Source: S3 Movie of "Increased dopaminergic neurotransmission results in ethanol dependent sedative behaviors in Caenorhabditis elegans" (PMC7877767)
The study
The authors place adult worms on food-free agar plates spread with 400 mM ethanol, film how they crawl, and count body bends and measure bend amplitude separately in the front and rear halves. They compare wild-type worms with dopamine-pathway mutants and with worms in which single neurons were destroyed by a two-photon laser.

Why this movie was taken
It is the wild-type mock-ablated control for the ablation of PDE, a pair of dopaminergic sensory neurons in the posterior half of the body. Ablations were done at the L2 larval stage and worms were tested as young adults; the paper does not detail the mock procedure. One dark worm is seen on a pale plate in transmitted light, in a single panel with no fluorescent marker. It was filmed at 120 min of ethanol exposure; the methods give 10 frames per second for 1 min. No clock or scale bar is visible in the frames supplied.

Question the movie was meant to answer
How does a mock-ablated wild-type worm move, in its front and rear halves, after 120 min on ethanol?

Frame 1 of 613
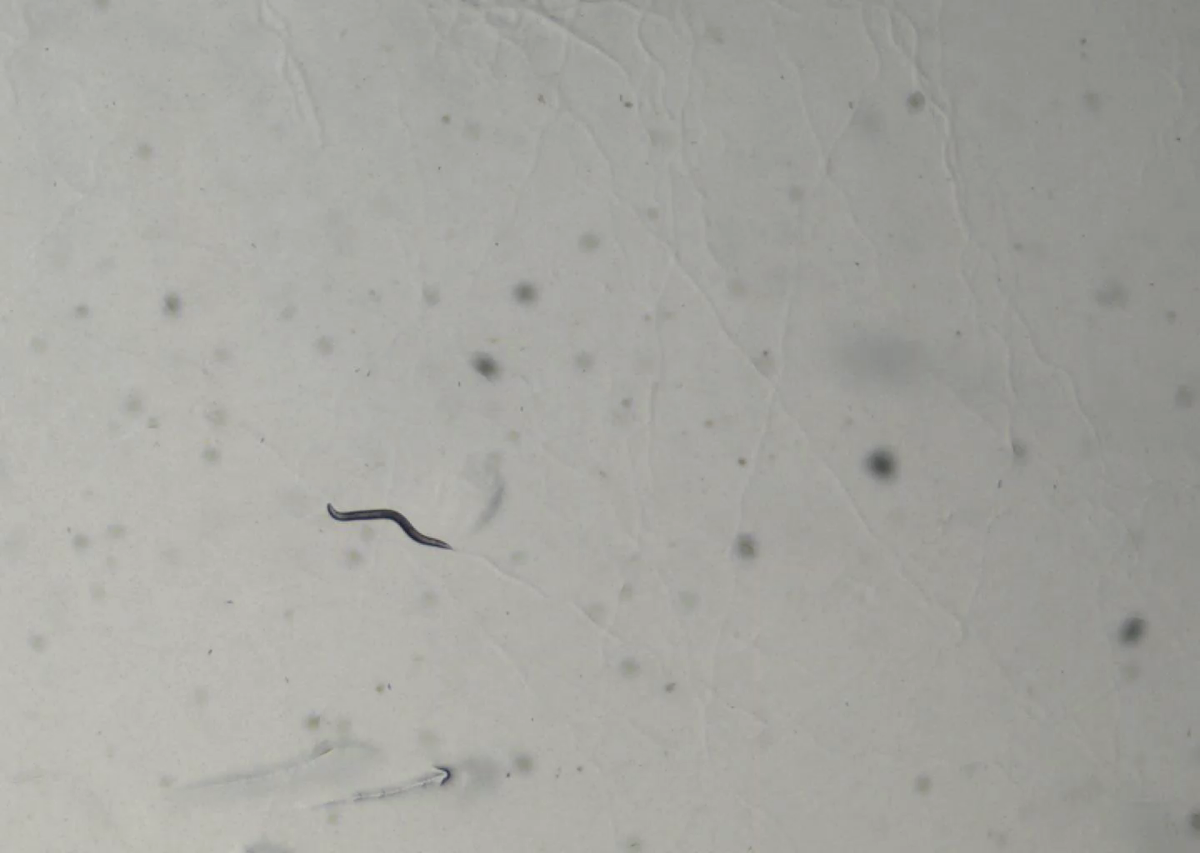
This young adult *C. elegans* moves by bending: motor neurons along the ventral cord excite body-wall muscle on one side while GABAergic neurons relax the other, and proprioceptive coupling passes each bend backward, so a head-to-tail wave pushes the worm forward against the agar. The worm lies on its side, so these dorsal-ventral bends appear in the plane of the plate. Dopamine from mechanosensory neurons, CEP and ADE in the head and PDE in the posterior body, is known to tune crawling. Ethanol generally depresses worm locomotion, partly by opening the BK potassium channel SLO-1, which lowers neuronal excitability. The experiment asks whether PDE influences how the two body halves move under ethanol; this control should still have PDE, though no marker shows it.

After 120 min on ethanol, the worm is neither straight nor limp. Its blunter end, probably the head, is hooked sharply, and a shallower S-bend runs through the midbody into the tapered tail, so muscles in both halves are holding curvature. A faint groove in the agar continues from the tail, suggesting the worm crawled forward to this spot. One posture cannot show whether the bends are travelling, or whether the front and rear move equally.

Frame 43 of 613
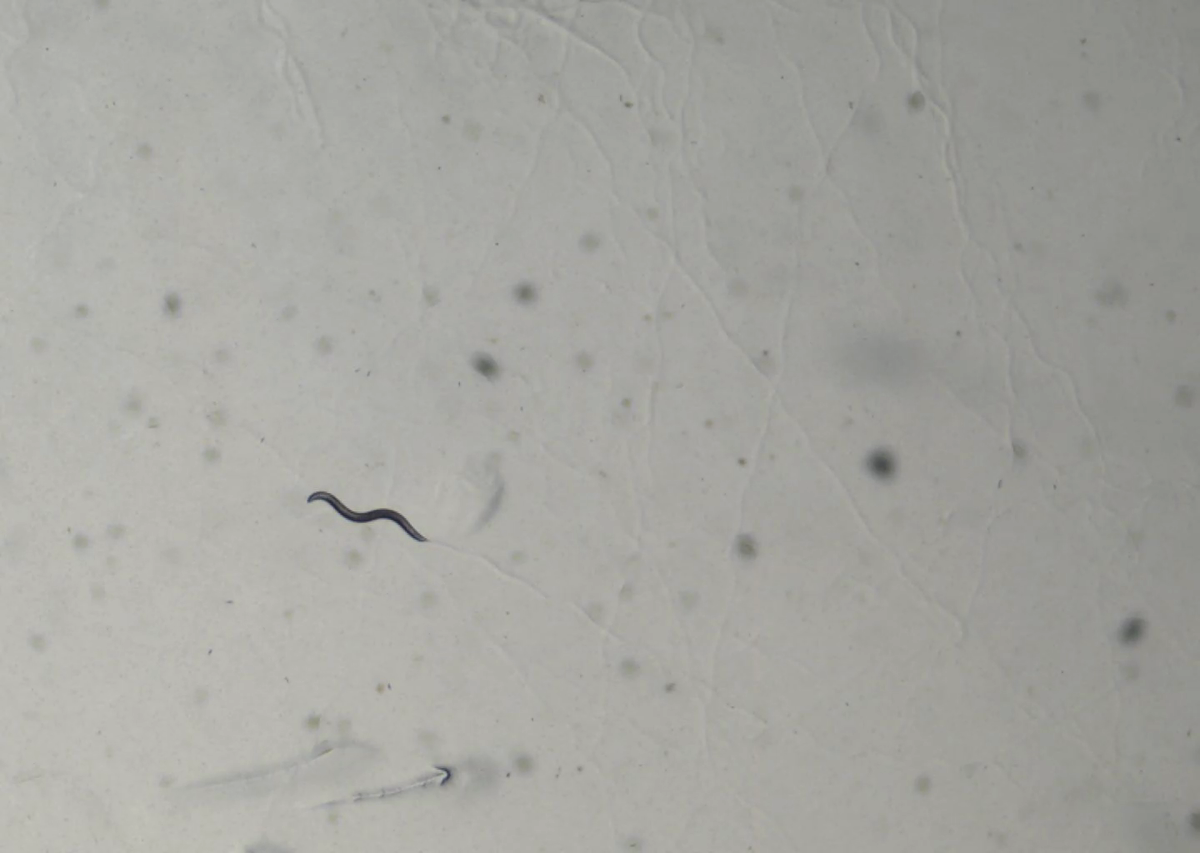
The worm is crawling forward by sending bends from front to back, so the motor circuit still generates and passes on a coordinated wave after 120 min on ethanol. The hooked end leads and starts each bend, which strengthens its identification as the head. The hook first tightens, then unwinds, and the head swings to the opposite side, probably as excitation moves from one set of dorsal or ventral head and neck muscles to the other.

Meanwhile the first bend opens out and settles into the anterior body as a broad trough. The midbody crest stays almost fixed on the agar while the body slides through it, and the old rear bend runs off at the tail, so both halves carry the wave.

Each image is shown three times in this file, so at 10 images per second this interval lasted about 1.4 s, in which the worm advanced nearly a fifth of its length, about 0.13 body lengths per second. That is an ordinary kind of crawling pace, so speed alone does not show that ethanol is depressing the motor circuit.

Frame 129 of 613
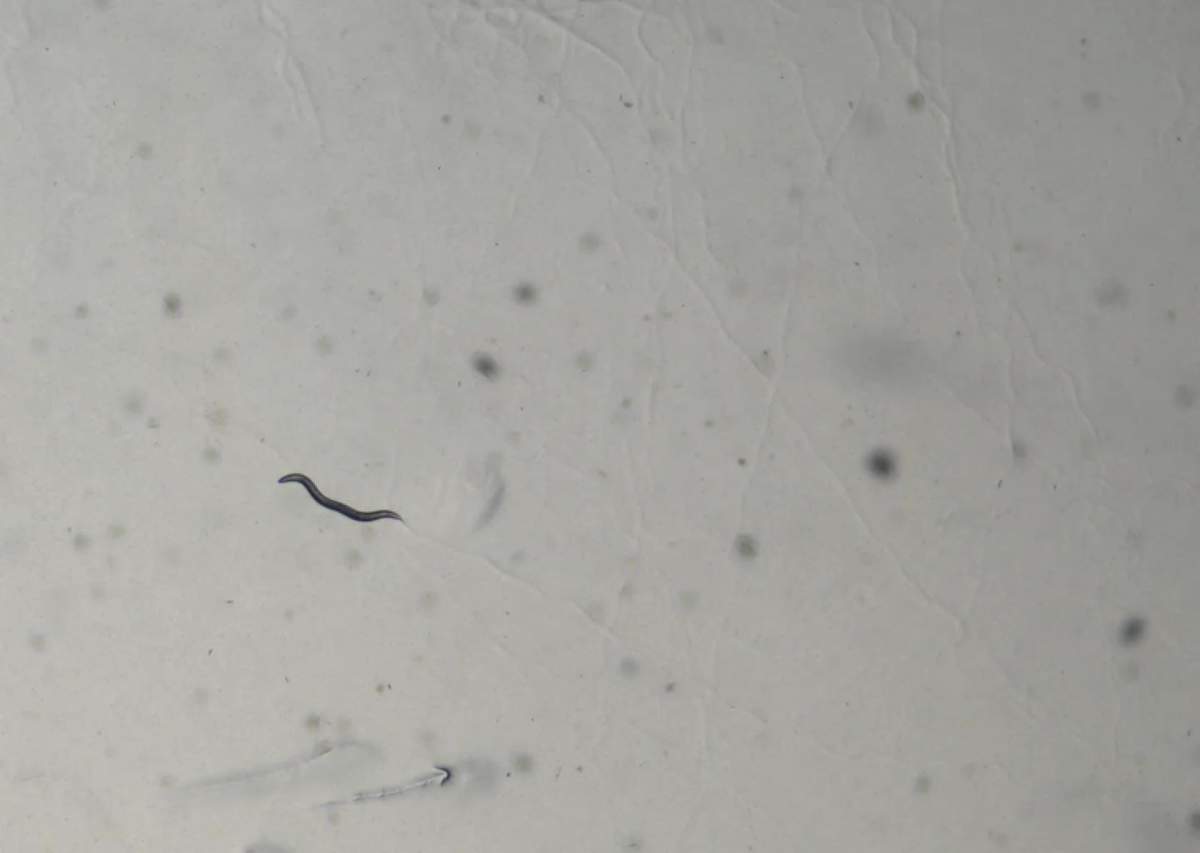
The worm is still crawling forward, but the head now completes a strong bending cycle while less curvature reaches the trunk. Over about 2.9 s, the head straightens, bends sharply to the opposite side and holds that hook for over a second, then swings back to nearly its starting curve, so head motor neurons can still alternate the opposing muscle groups. That is about 0.35 cycles per second, a little below the 0.47 typical of untreated forward crawling [PMC7986531].

The head bend present at the start flattens as it enters the anterior body, and even the sharp hook unwinds to a shallow curve ahead of midbody once the head swings back. Body motor neurons sense bending just ahead of them, so ethanol may be weakening this relay or the muscle response. Another explanation is that the body barely slides while the head is hooked, so little of the trunk is drawn into the bend before the head undoes it.

The rear crest holds its place on the agar as the body slides through it, leaving it near the tail. The tail advances without reversal, but the worm gains only about a quarter of its length, roughly two-thirds of its earlier pace, and is slowest during the hook.

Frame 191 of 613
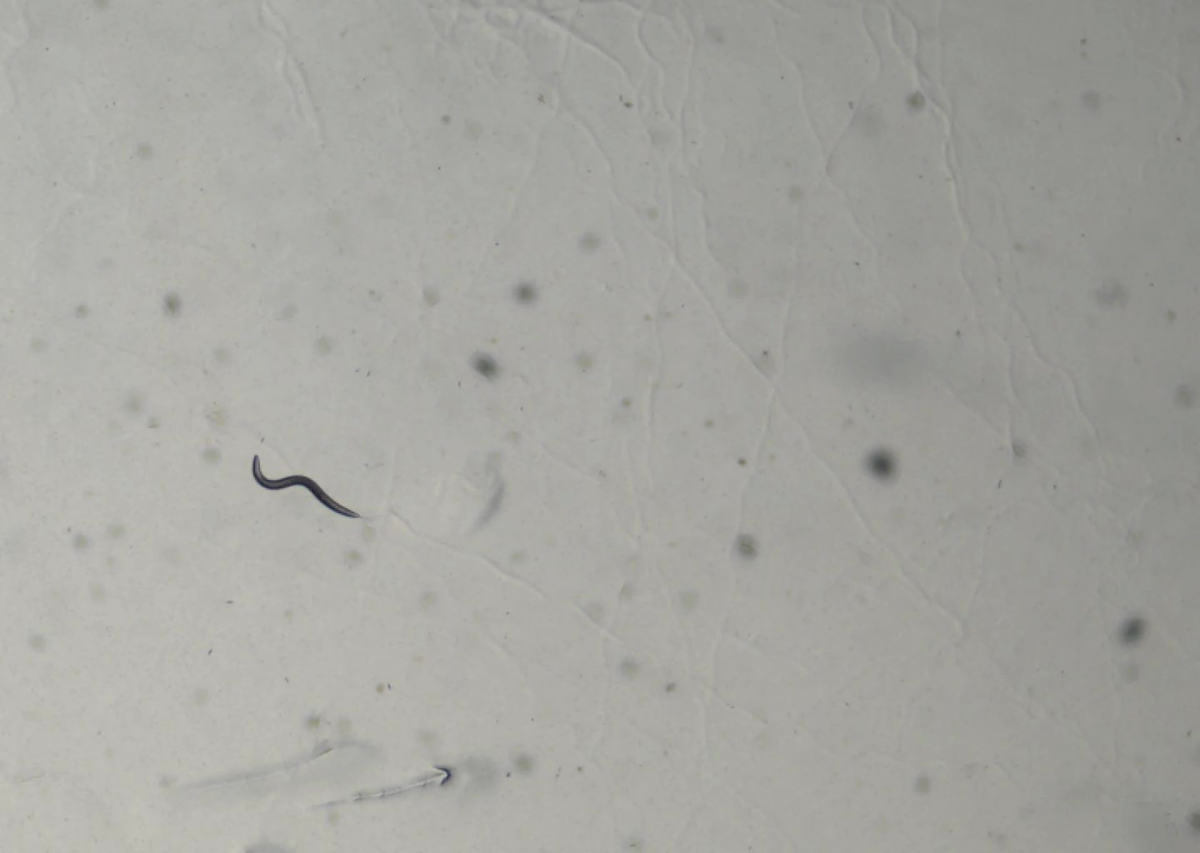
The worm is now passing a head bend back largely intact. At the start the bend sat just behind the head, and the head kept it for about 0.8 s, with the tip wavering. The head then reversed and hooked sharply to the opposite side, its deepest bend so far, probably as excitation switched between opposing head muscles. The crest stayed almost fixed on the agar as the body slid through it, so about 2 s after the start it lies at midbody, still clearly curved, with about two-thirds of its original angle.

This weakens the idea that ethanol had broken the head-to-trunk relay. The earlier flat midbody followed a hook almost as deep as this one, so depth at the head is not enough; what differs now is that the body slides steadily while the bend is held. Neural or muscle drive may also vary from cycle to cycle.

The old posterior trough runs off at the tail, leaving the rear nearly straight while the front is strongly bent. That could be the phase of the wave rather than a weaker rear, since the new crest has only just arrived there. The worm gains almost a third of its length without reversing, slightly faster than at the start.

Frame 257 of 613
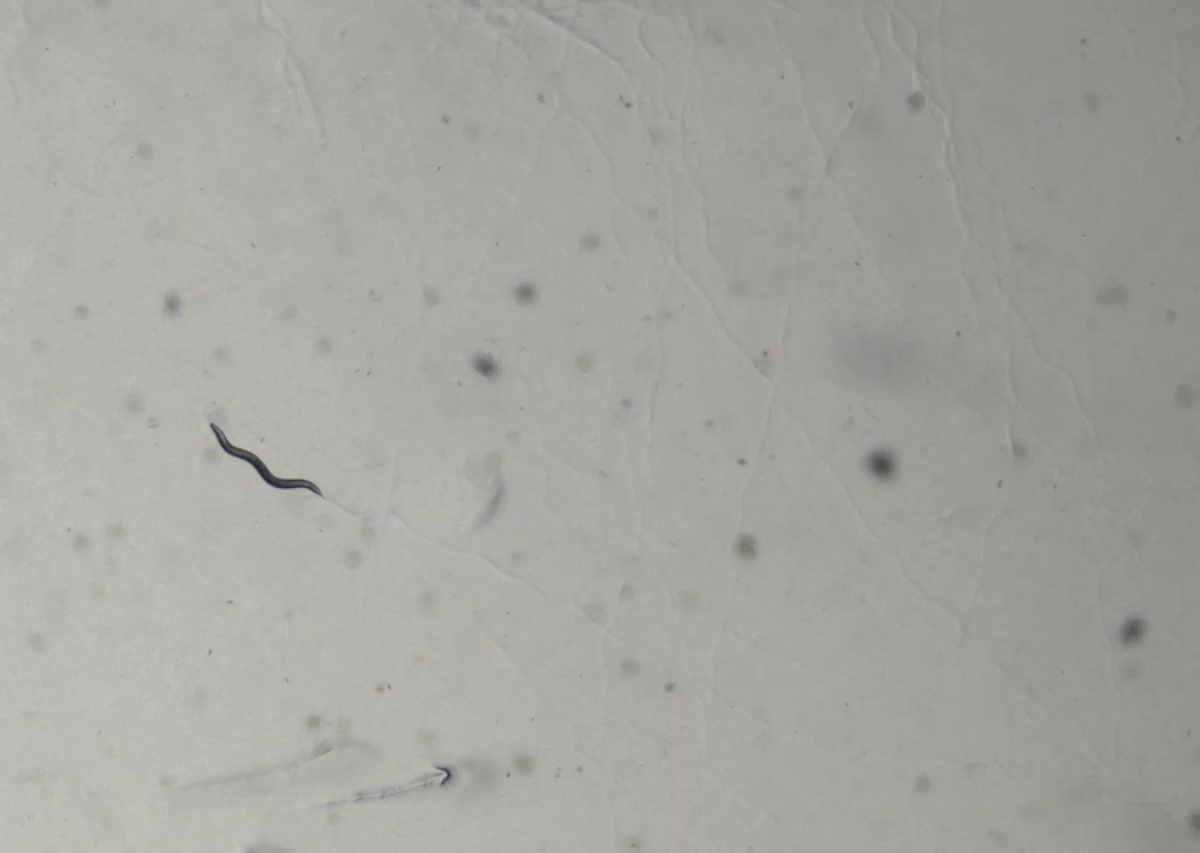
The worm delivers its bend to the rear half. The anterior trough held its place on the agar while the body slid forward through it, so it now lies in the posterior body, still clearly curved, with the old midbody crest just ahead of the tail tip. The nearly straight rear seen before was therefore mostly a phase of the wave, and posterior muscle can still hold a bend after 120 min on ethanol.

The head also switched sides faster. It unhooked and bent to the opposite side within about 0.7 s, then turned back by about 1.5 s and straightened, completing this cycle in about 2.2 s compared with the slow 2.9 s cycle earlier. Probably each muscle group was released before the bend spread far behind the head, because the new front bends turn through smaller angles and lie closer together than the hook. The worm still gained about a third of its length without reversing, so this shallower waveform gave similar progress. Cycle-to-cycle variation remains likelier than a steady change in ethanol's effect.

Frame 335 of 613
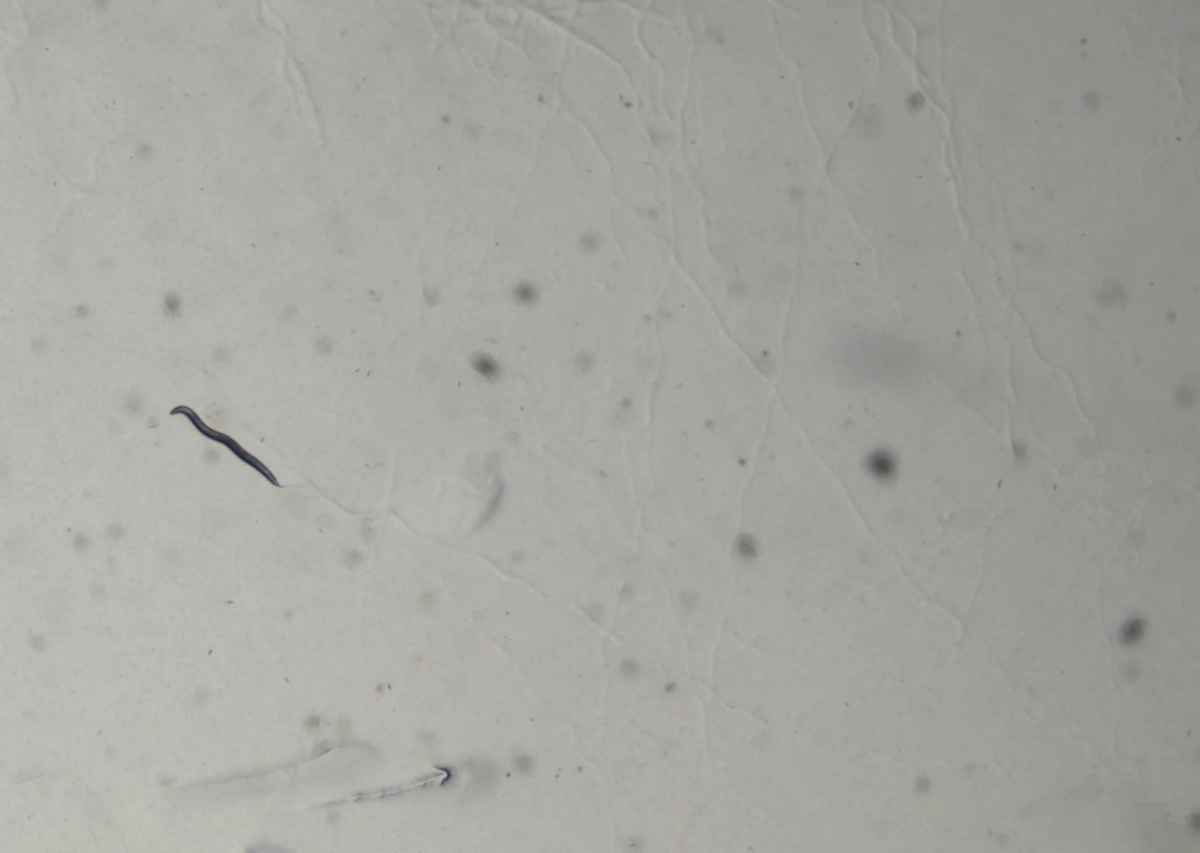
The worm's head keeps alternating, but its trunk is now receiving only weak bends. Over about 2.6 s the head hooks to one side, crosses to the other, then hooks back, with similar hooks about 2 s apart. The worm advances about a third of its length without reversing, but it slows steadily, from about 0.15 to under 0.1 body lengths per second.

The posterior trough stays put on the agar until the body slides off it at the tail, leaving the rear almost straight. This time wave phase is not a full explanation: the first hook has flattened into a slight ripple by midbody, so no strong bend follows it. That partly revives the idea of weak head-to-trunk relay, which the earlier intact bend had weakened.

Ethanol could be lowering motor-neuron or muscle excitability enough to make relay unreliable. Alternatively, quick head reversals on a slow body may crowd opposite bends together, so they partly cancel. The movie cannot separate these, or show what PDE contributes.

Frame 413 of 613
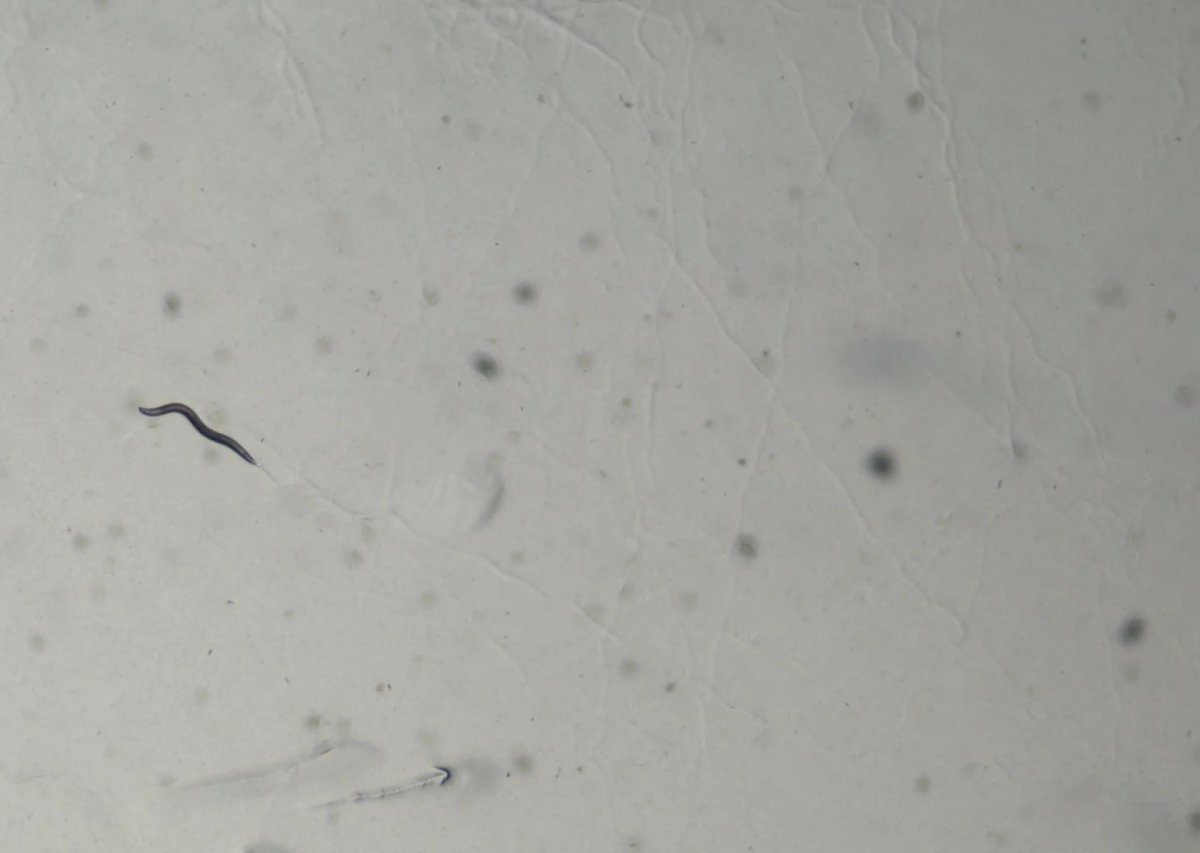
The worm is rebuilding curvature in its front half, so the weak bends seen last time were not a lasting loss of head-to-body relay. Over about 2.6 s, the head unhooks, bends sharply to the opposite side by about 0.7 s, then swings back into a broader curve that now occupies the anterior body; at the end the tip is already turning the other way.

Both bends that began in the first part fare badly. The sharp opposite bend loses most of its angle as the head swings back, and arrives near midbody as a shallow trough, while the starting hook survives only as a slight crest toward the rear. The shallower rear half therefore probably reflects weak bends inherited from the front, not necessarily weak posterior muscle. Quick reversals cancelling bends remain plausible, as does ethanol varying motor-neuron drive from cycle to cycle.

The worm gains only about a quarter of its length, without reversal, because it almost stalls for roughly a second after the sharp head bend. It then speeds up again as the broad curve forms, reaching about 0.14 body lengths per second on average, so recovery of anterior curvature and of speed begin together.

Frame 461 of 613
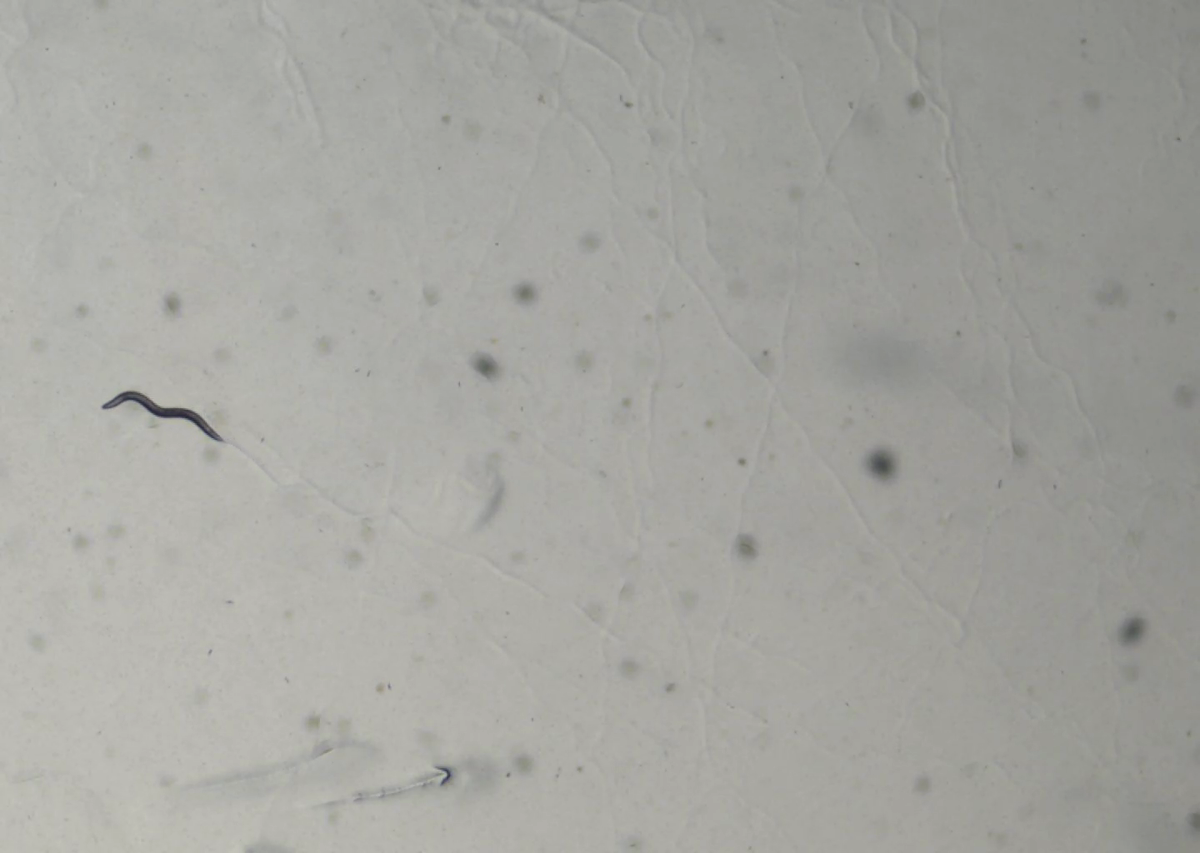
The worm is now relaying bends well through the whole body, and it is crawling at its fastest pace so far: about 0.3 body lengths in 1.6 s, roughly twice the previous average and without reversing. The head swings to the opposite side within about 0.3 s, then hooks back by about 1.1 s, so the opposing head muscles probably alternate promptly. The broad anterior crest keeps its place on the agar while the body slides through it, reaching the rear half still clearly curved. The trough made by the head swing stays put too and ends near midbody.

The rear bend is somewhat shallower than the new front one, but posterior muscle is plainly carrying the wave. Head timing is close to that seen when bends faded on a slower body, so faster sliding may now keep successive bends apart, which fits the crowding idea. Equally, better relay could be producing the extra thrust. Either way, ethanol's effect still looks variable rather than progressive.

